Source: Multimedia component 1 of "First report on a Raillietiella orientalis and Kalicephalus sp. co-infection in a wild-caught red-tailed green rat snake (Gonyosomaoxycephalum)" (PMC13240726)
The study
The authors examine a wild-caught red-tailed green rat snake (Gonyosoma oxycephalum), imported from Indonesia, that died in quarantine in Germany. They use necropsy, histology, faecal microscopy, electron microscopy and DNA sequencing to characterise its parasites, including the pentastomid Raillietiella orientalis.

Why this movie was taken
It belongs to the description of embryonated pentastomid eggs in faecal samples collected after the snake's death. It is a single light-microscope view with no fluorescent marker or stain mentioned; colours are not reporters. One egg containing a larva lies among sample debris. Whether this is the direct saline smear or the flotation preparation is not stated. There is no printed clock or scale bar; the paper gives egg length as 97.57 µm. Frame interval and playback speed are not given, and about two thirds of the frames are repeats. The caption gives only the component number, so the match rests on the text, file order and frames.

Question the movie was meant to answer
What is the state of the larva inside the egg, and does anything in or around the egg change during the recording?

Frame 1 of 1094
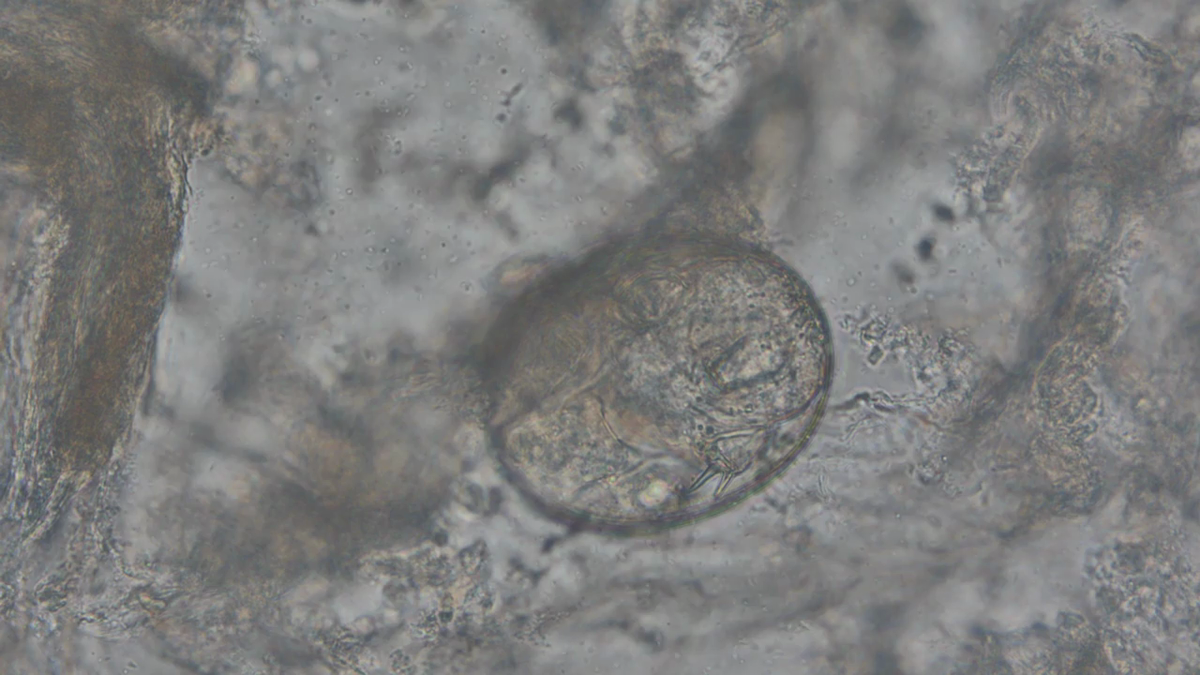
A pentastomid egg here encloses a primary larva, the stage that must leave the snake and infect another animal. Adult Raillietiella live in the snake's lung, where females mate and hold eggs while embryos develop; from other work, the eggs are carried up the airway, swallowed and passed in faeces. The larva then normally waits in its protective shell until an intermediate host eats it, probably a coprophagous insect first in R. orientalis, with amphibians or lizards carrying later stages. It hatches in the gut and uses stubby limbs with paired claws, and a piercing apparatus at the head end, to cross the gut wall.

This egg is well embryonated. The larva already fills most of the shell, its granular body marked by creases that suggest folding or limb boundaries, and sharp, paired hard points close to the shell are most likely the claws of one limb. The granules are probably yolk reserves or gut contents, and the elongate internal outline nearby cannot be assigned securely. The shell looks continuous where it is in focus, so there is no sign of hatching. A still image cannot tell a living larva from a well-preserved dead one; the movie tests this by whether claws, limbs or body move independently of the shell.

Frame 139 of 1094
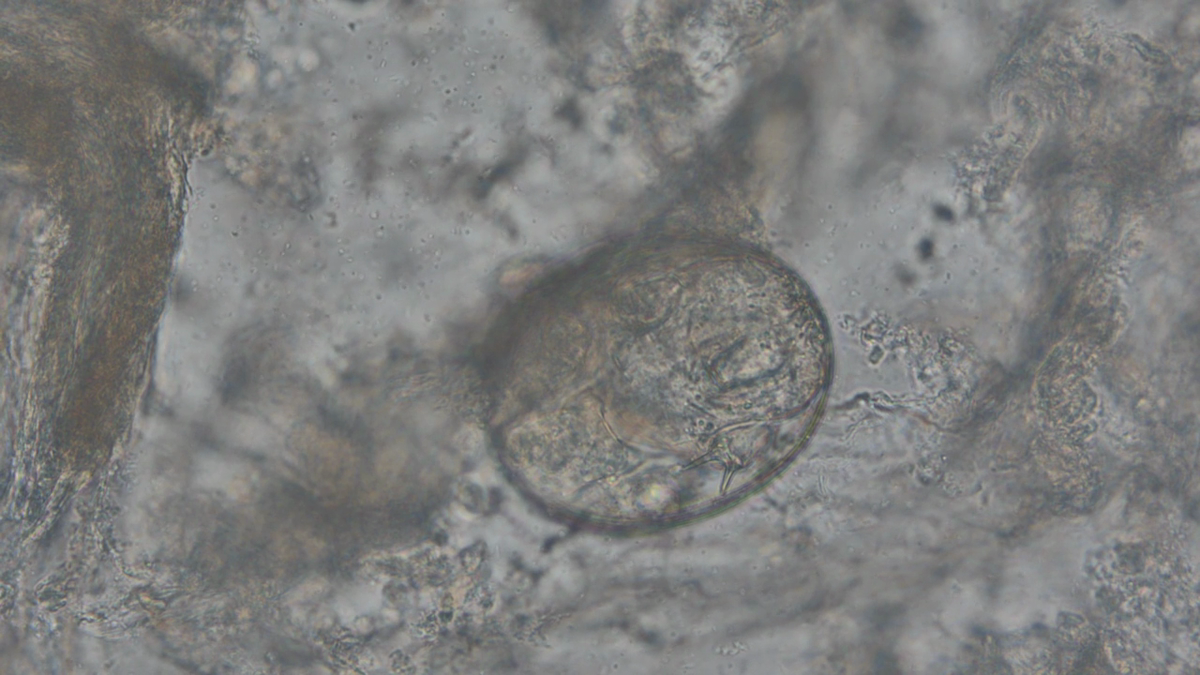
The larva is alive: it works the claws of one limb inside the closed shell. Early in the interval the two points lie close together and nearly parallel. They then swing apart, the one turning along the body moving its tip by roughly 6 µm (scaled from the reported egg length) and the other tilting slightly more toward the shell wall; from about the middle of the interval they stay splayed with little further change. The shell and the debris touching it keep their position and sharpness, so drift of the egg or a focus change would not explain this change in angle between the claws.

In pentastomids generally, such claws are hard cuticle moved by muscles at their base, so a small contraction or relaxation there probably rotates them. This also supports the earlier reading of paired claws on one limb. The soft body wall around the claw base is drawn inward by about 2 µm as the claws open, so the whole limb probably retracts a little, and a rounded lobe on the opposite flank changes its outline too. The large crease stays in place, so more than one part works but the larva does not roll. The shell shows no break, and nothing yet indicates hatching. The larva has outlived its host, although movement alone does not prove infectivity.

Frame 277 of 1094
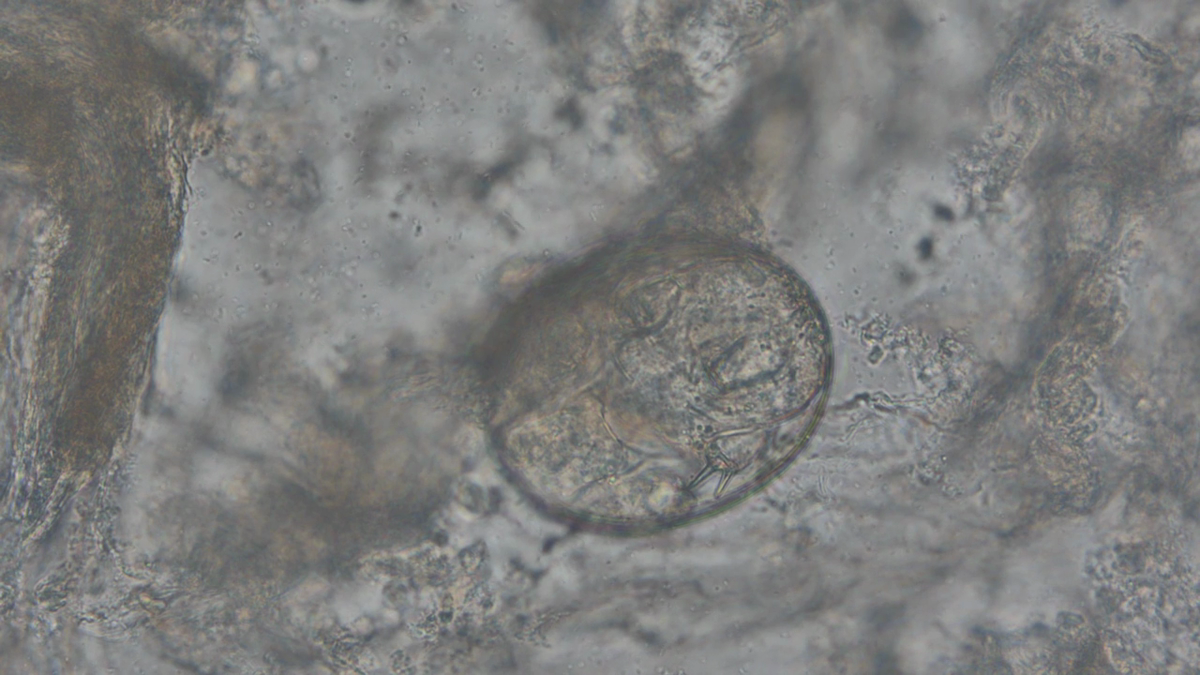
The larva reverses its earlier claw movement: the splayed pair gradually closes again. The claw lying along the body swings toward the shell, while its partner tilts back toward it. Most of this convergence happens in the first half of the interval, and the two then stay close to parallel with only small adjustments. The egg's outline and the debris beside it hold still, so the limb is moving within the shell.

Opening followed by closing strengthens the case for a living, working limb, since passive settling would not readily return the claws to nearly their starting arrangement. Muscles at the claw bases probably drive one phase, but the other could be active pulling or elastic recoil of the cuticle, which this view cannot separate. Around the middle of the interval, the bright droplet-like structure near the claws makes its own quick move of about 2 µm toward them and stays there. Since it shifts faster than the claws are closing, it is probably pulled by other muscle rather than merely pushed aside, though neighbouring tissue could still be carrying it. The lobe on the opposite flank also keeps reshaping, whereas the main body folds barely change. The larva is not turning over, and the visible shell remains unbroken, with no sign of hatching.

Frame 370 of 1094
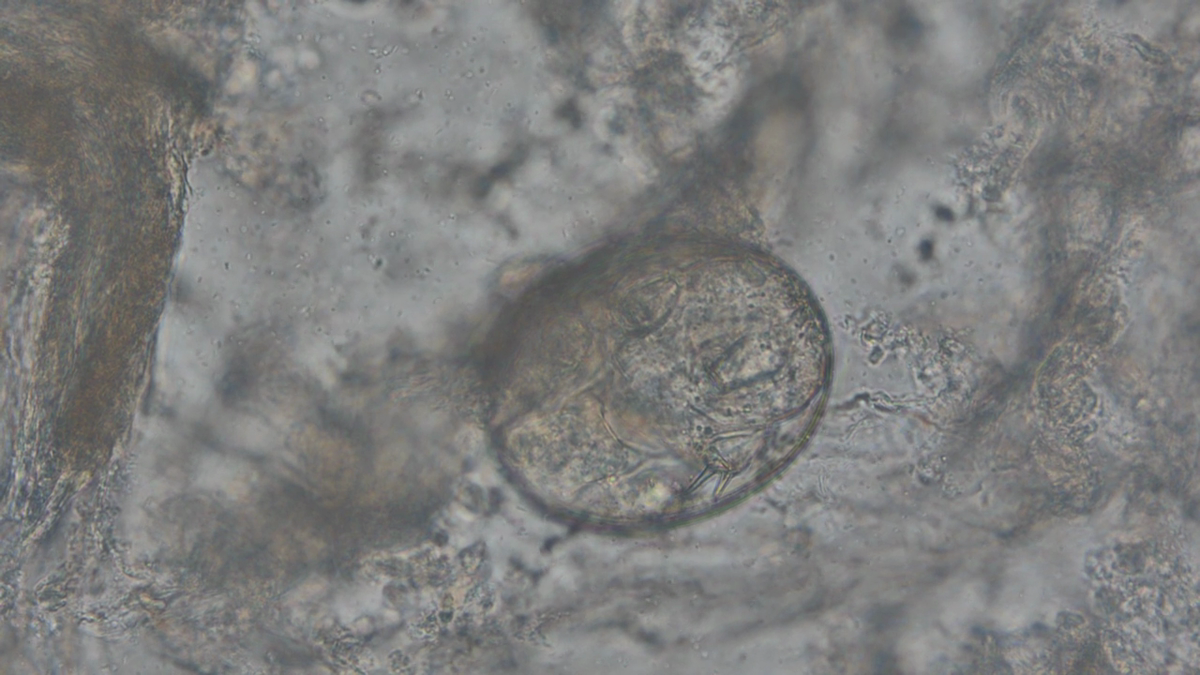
The larva's claws are now nearly quiet, staying close to parallel and shifting only slightly, but the neighbouring tissue still moves. The bright droplet-like structure beside the claws slides back away from them by about 2 µm over the first half of the interval, undoing its earlier move, and the body wall at the claw base eases a little. Debris outside the egg keeps its sharpness through this, so tissue movement explains it better than focus. A structure that moves toward the claws and then returns is more likely a working body part, perhaps another limb seen end-on, than an inert droplet. The main folds and the elongate internal outline keep their arrangement. Activity is therefore intermittent and can pass from one part to another, rather than following a steady rhythm.

Outside the shell, tiny particles in the clear fluid keep changing position, and a thin rod appears near the egg. These are probably faecal bacteria or fine debris, moved by Brownian motion, flow or swimming. None is seen entering the egg. The visible shell stays continuous, so the larva remains enclosed and there is still no sign of hatching.

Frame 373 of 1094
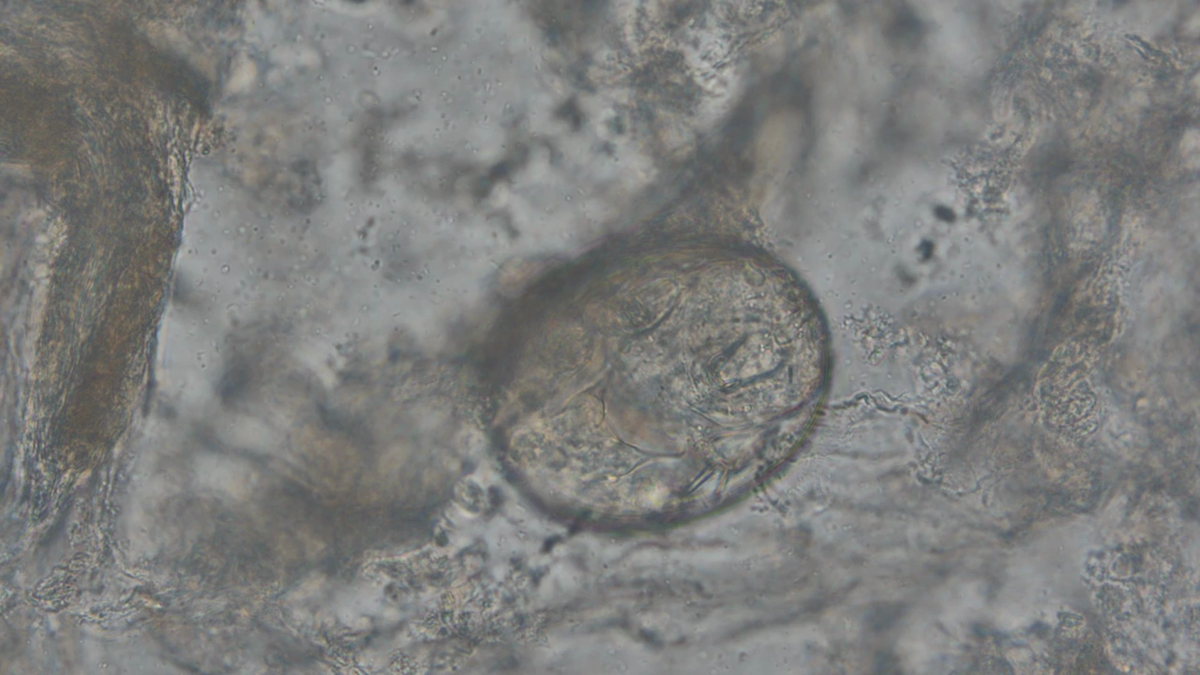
The larva shows no clear movement over these few frames; the abrupt change is a shift of focus to another depth, since debris well outside the egg changes sharpness at the same moment. The claws become fainter but keep their nearly parallel arrangement, so this is neither renewed limb activity nor a rearrangement of the body.

The new plane does add some anatomy. Many granules in the larva switch from dark to bright points, as refractile droplets do through focus, which fits stored lipid or yolk but does not identify it. Curved lines now stand out around the elongate internal outline, so it may be part of a larger structure, perhaps another limb or the piercing apparatus; neither can be confirmed here. The shell's rim looks broader because of the focus, not because the shell has thickened, and it remains continuous where visible.

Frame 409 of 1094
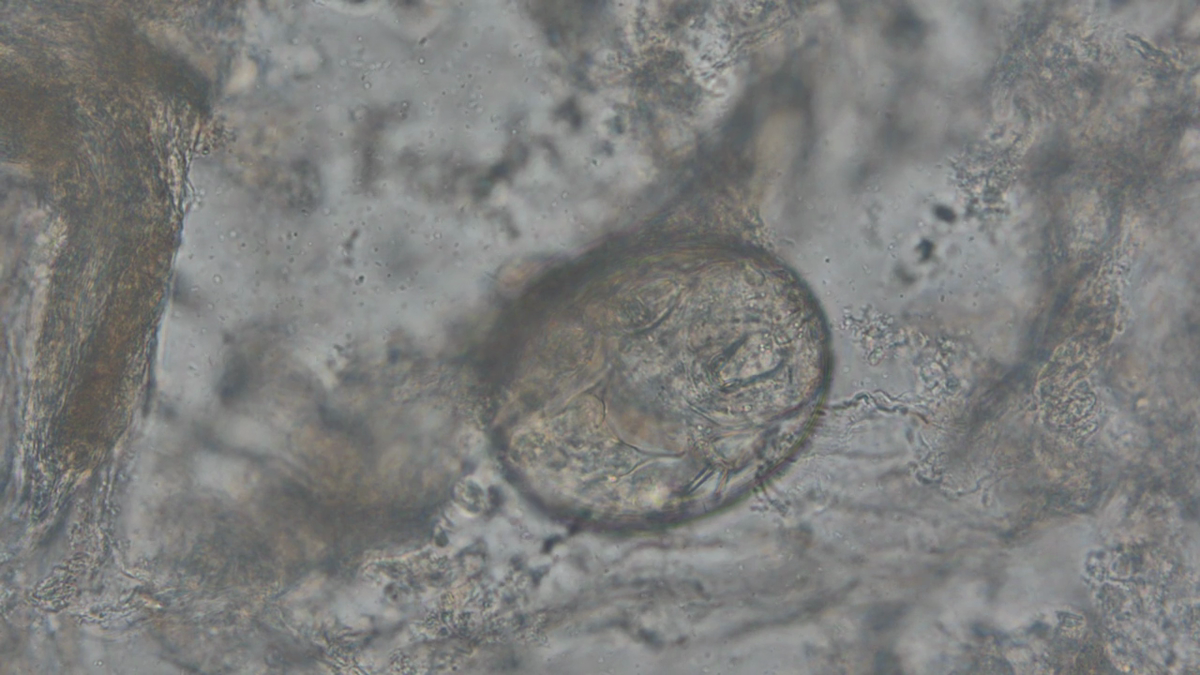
The larva stays quiet. Its claws remain nearly parallel and close to the shell, and the curved lines around the elongate internal outline hold the same arrangement in this focal plane. This prolongs the limb's pause, but slight or out-of-plane contractions would be missed, so it is not evidence that the larva has died. A resting larva might also spend its yolk reserves slowly while it waits for a host, though nothing here measures metabolism.

The visible activity is in the fluid outside. A small dark cluster of grains drifts gradually away from the egg and changes its tilt, while finer particles shift individually and pass in and out of focus. The larger debris and the egg stay put, so the whole preparation is not sliding. The cluster's slow drift probably reflects weak local flow, with Brownian motion jostling the finest grains; bacterial swimming is possible but not shown. The shell still looks closed.

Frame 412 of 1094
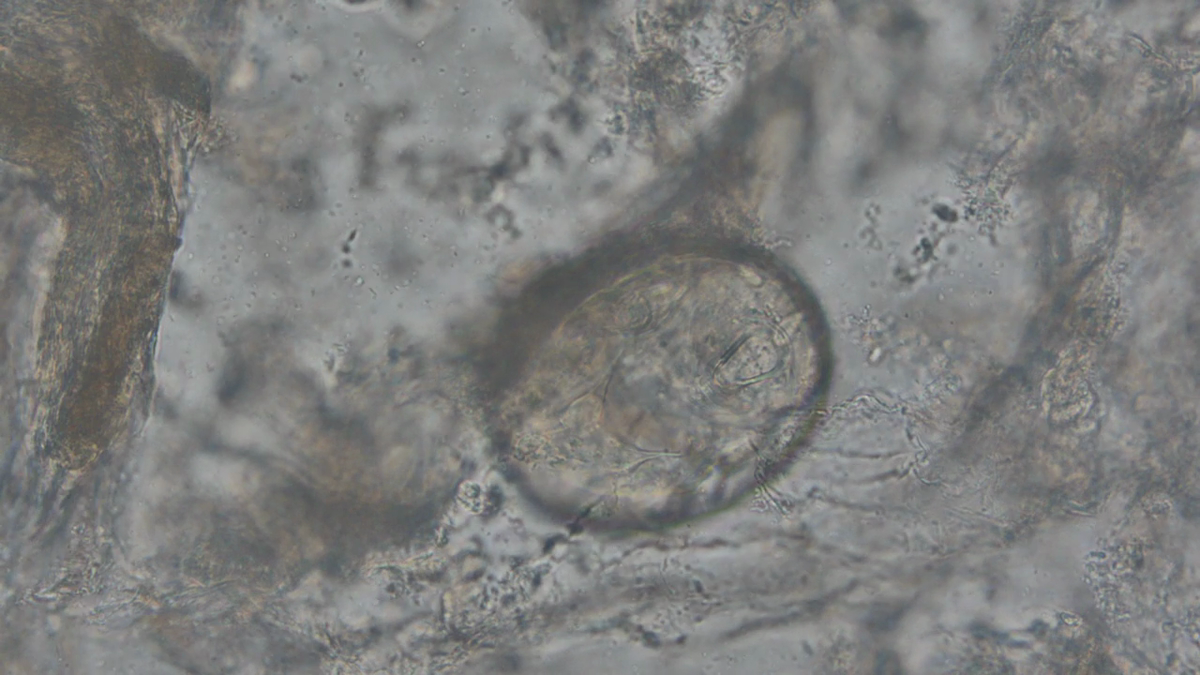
The larva shows no movement that can be separated from another change of focus: over these few frames the claws fade together while debris well outside the egg also changes sharpness. Their disappearance is therefore not withdrawal of the limb, and the claw pause can no longer be followed in this plane.

The deeper or shallower view is more informative about the opposite part of the body. The elongate outline resolves into a firm-edged, U-shaped frame, its two long sides joined at the inner end, with curved lines and a small pointed structure between it and the shell. Pentastomid larvae generally have a U-shaped cuticular frame around the mouth with a piercing apparatus ahead of it, so this is probably the head end. That makes another limb, suggested earlier, less likely, though a dorsal organ or a fold of cuticle remains possible. The point does not breach the shell, which still looks closed.

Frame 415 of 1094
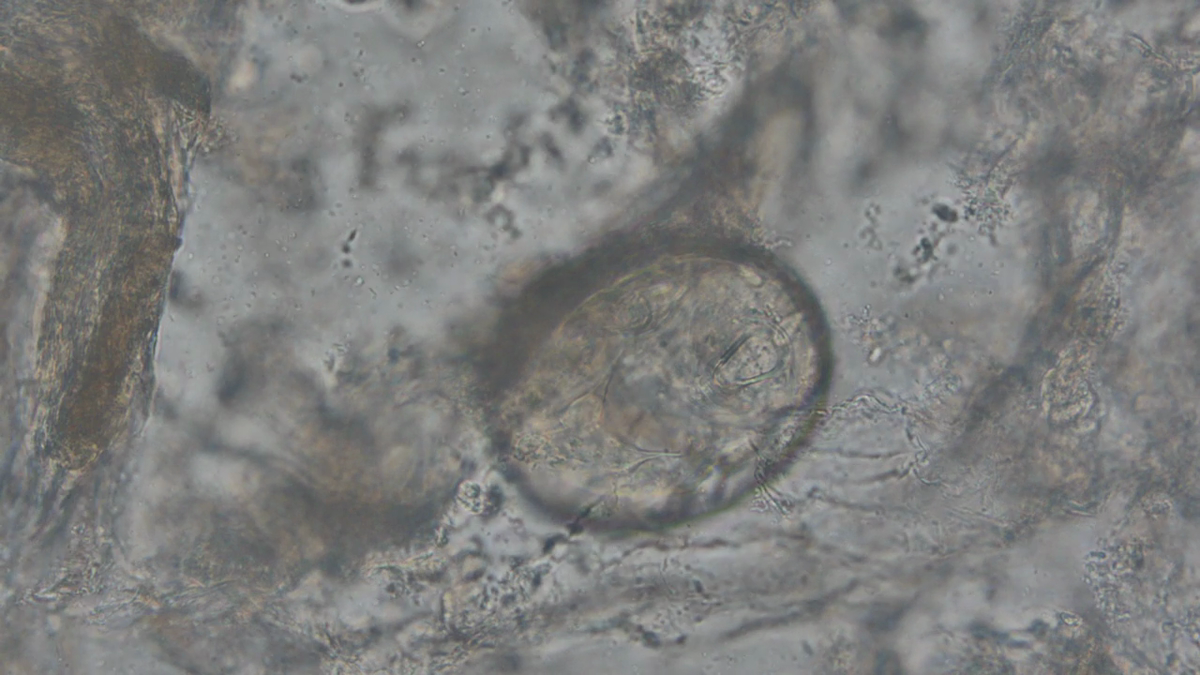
The larva does not visibly change over these three frames: the U-shaped frame, the small point ahead of it and the curved lines around them keep the same arrangement, and the shell still looks closed. Because many frames are repeats, this interval may hold only one new image, so it adds almost nothing to the length of the pause and cannot exclude slow or weak contractions.

The debris beside the egg also keeps its sharpness, so the focus has settled. The probable mouth frame therefore now lies in a steady plane, where any later pulling or swallowing movement could be told apart from a focus change. A firm, unchanging outline fits stiff cuticle with its muscles at rest, but does not by itself confirm that this is the mouth.

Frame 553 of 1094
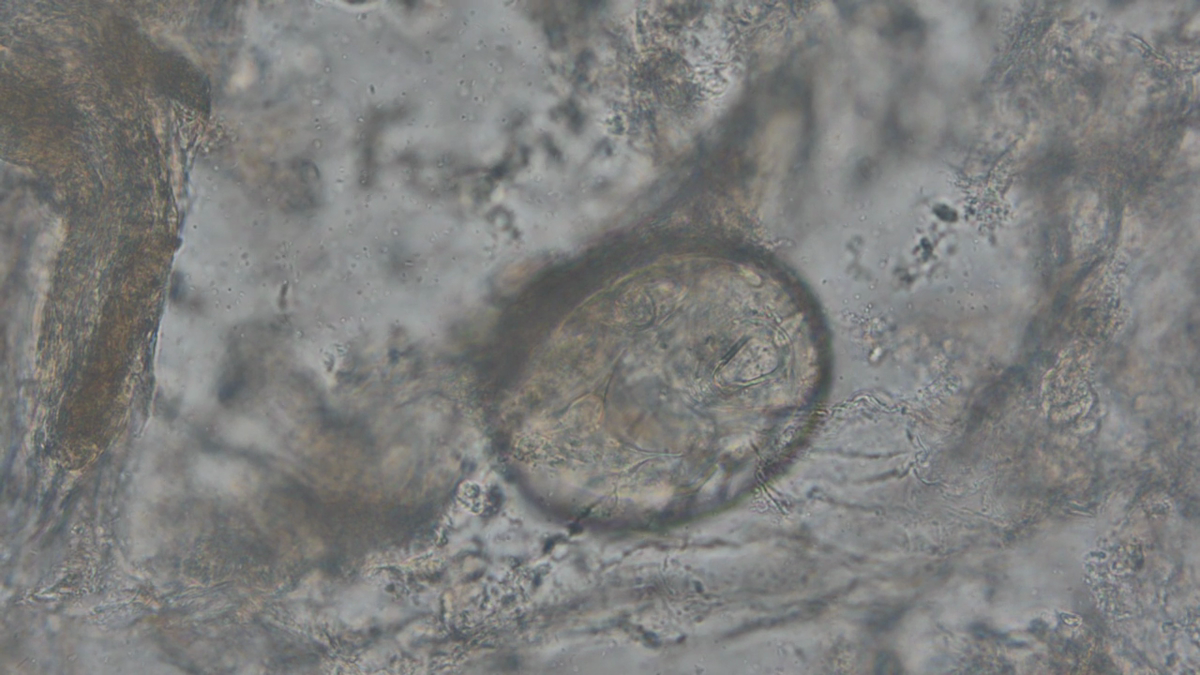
The larva is not fully at rest: the U-shaped frame, probably its mouth support, shifts by about a third of a micrometre toward the claw-bearing side during the middle of the interval and stays there, while the small point ahead of it hardly moves. Debris outside the egg keeps its sharpness, so this is tissue movement rather than focus. It is one slow, very small displacement with no return, so neither rhythmic swallowing nor a piercing thrust is evident. The blurred limb and the body wall beside it shift farther, probably drawing the frame along passively. The rounded lobe with a ring-like outline on the opposite flank also changes shape, as a contracting limb or body wall would. Small internal adjustments without an attack on the shell suit a larva still waiting in its egg, since in pentastomids hatching generally follows arrival in a host's gut.

Outside, the dark grain cluster keeps drifting steadily away from the egg and blurs as it leaves focus. A second loose group, on the opposite side of the egg, shifts in roughly the same direction. Weak shared flow therefore remains more likely than bacterial swimming. The shell still shows no opening.

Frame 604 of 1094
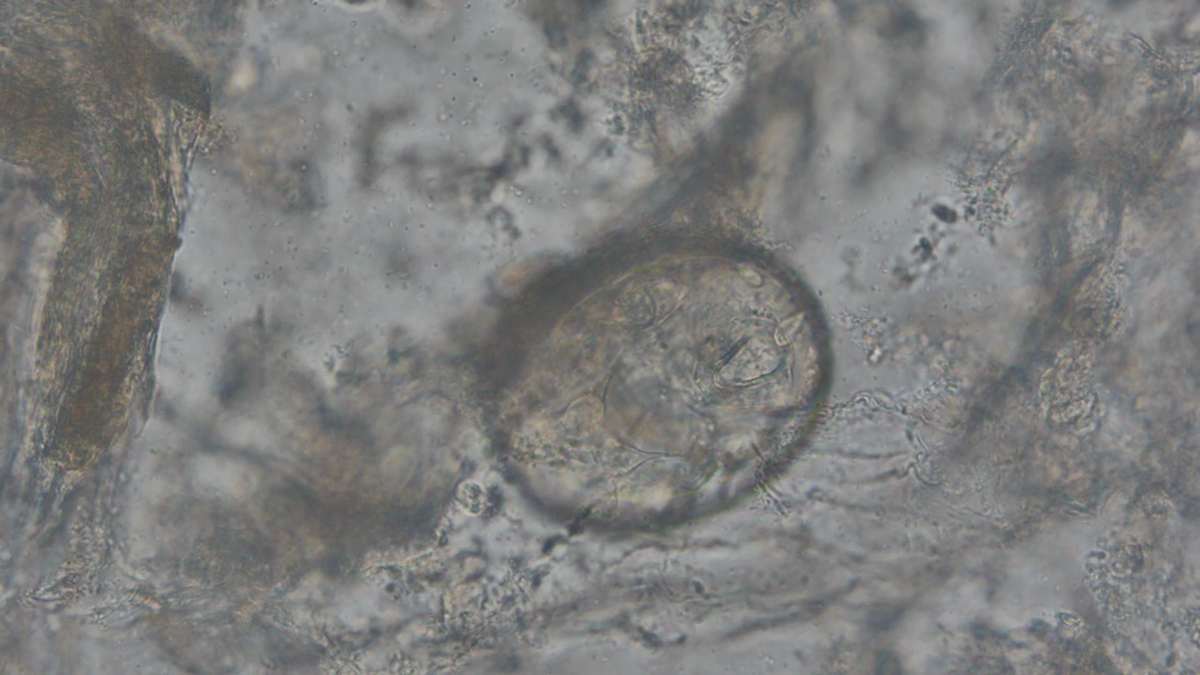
The larva is at rest through this interval. The stiff U-shaped frame, the small point ahead of it, the rounded lobe with its ring-like outline and the blurred limb all hold their places, so the slow internal adjustments seen before have stopped. Nothing suggests a pull on the mouth or a thrust of the piercing apparatus. Only at the very end does the small structure between the frame and the shell stand out as a clearer wedge. Debris outside the egg changes sharpness at the same moment, so this is the start of a focus change and not muscle action. The wedge stops inside the shell, so this is not evidence of boring or hatching.

Stillness right after movement, in an unchanged plane, shows that the earlier shifts were not slow settling of the whole preparation. It fits muscles that work briefly and then rest.

Outside, the grain cluster keeps drifting away from the egg at nearly its earlier pace, toward the edge of a debris mass. The weak flow therefore continues, and it carries grains past an egg that stays put.

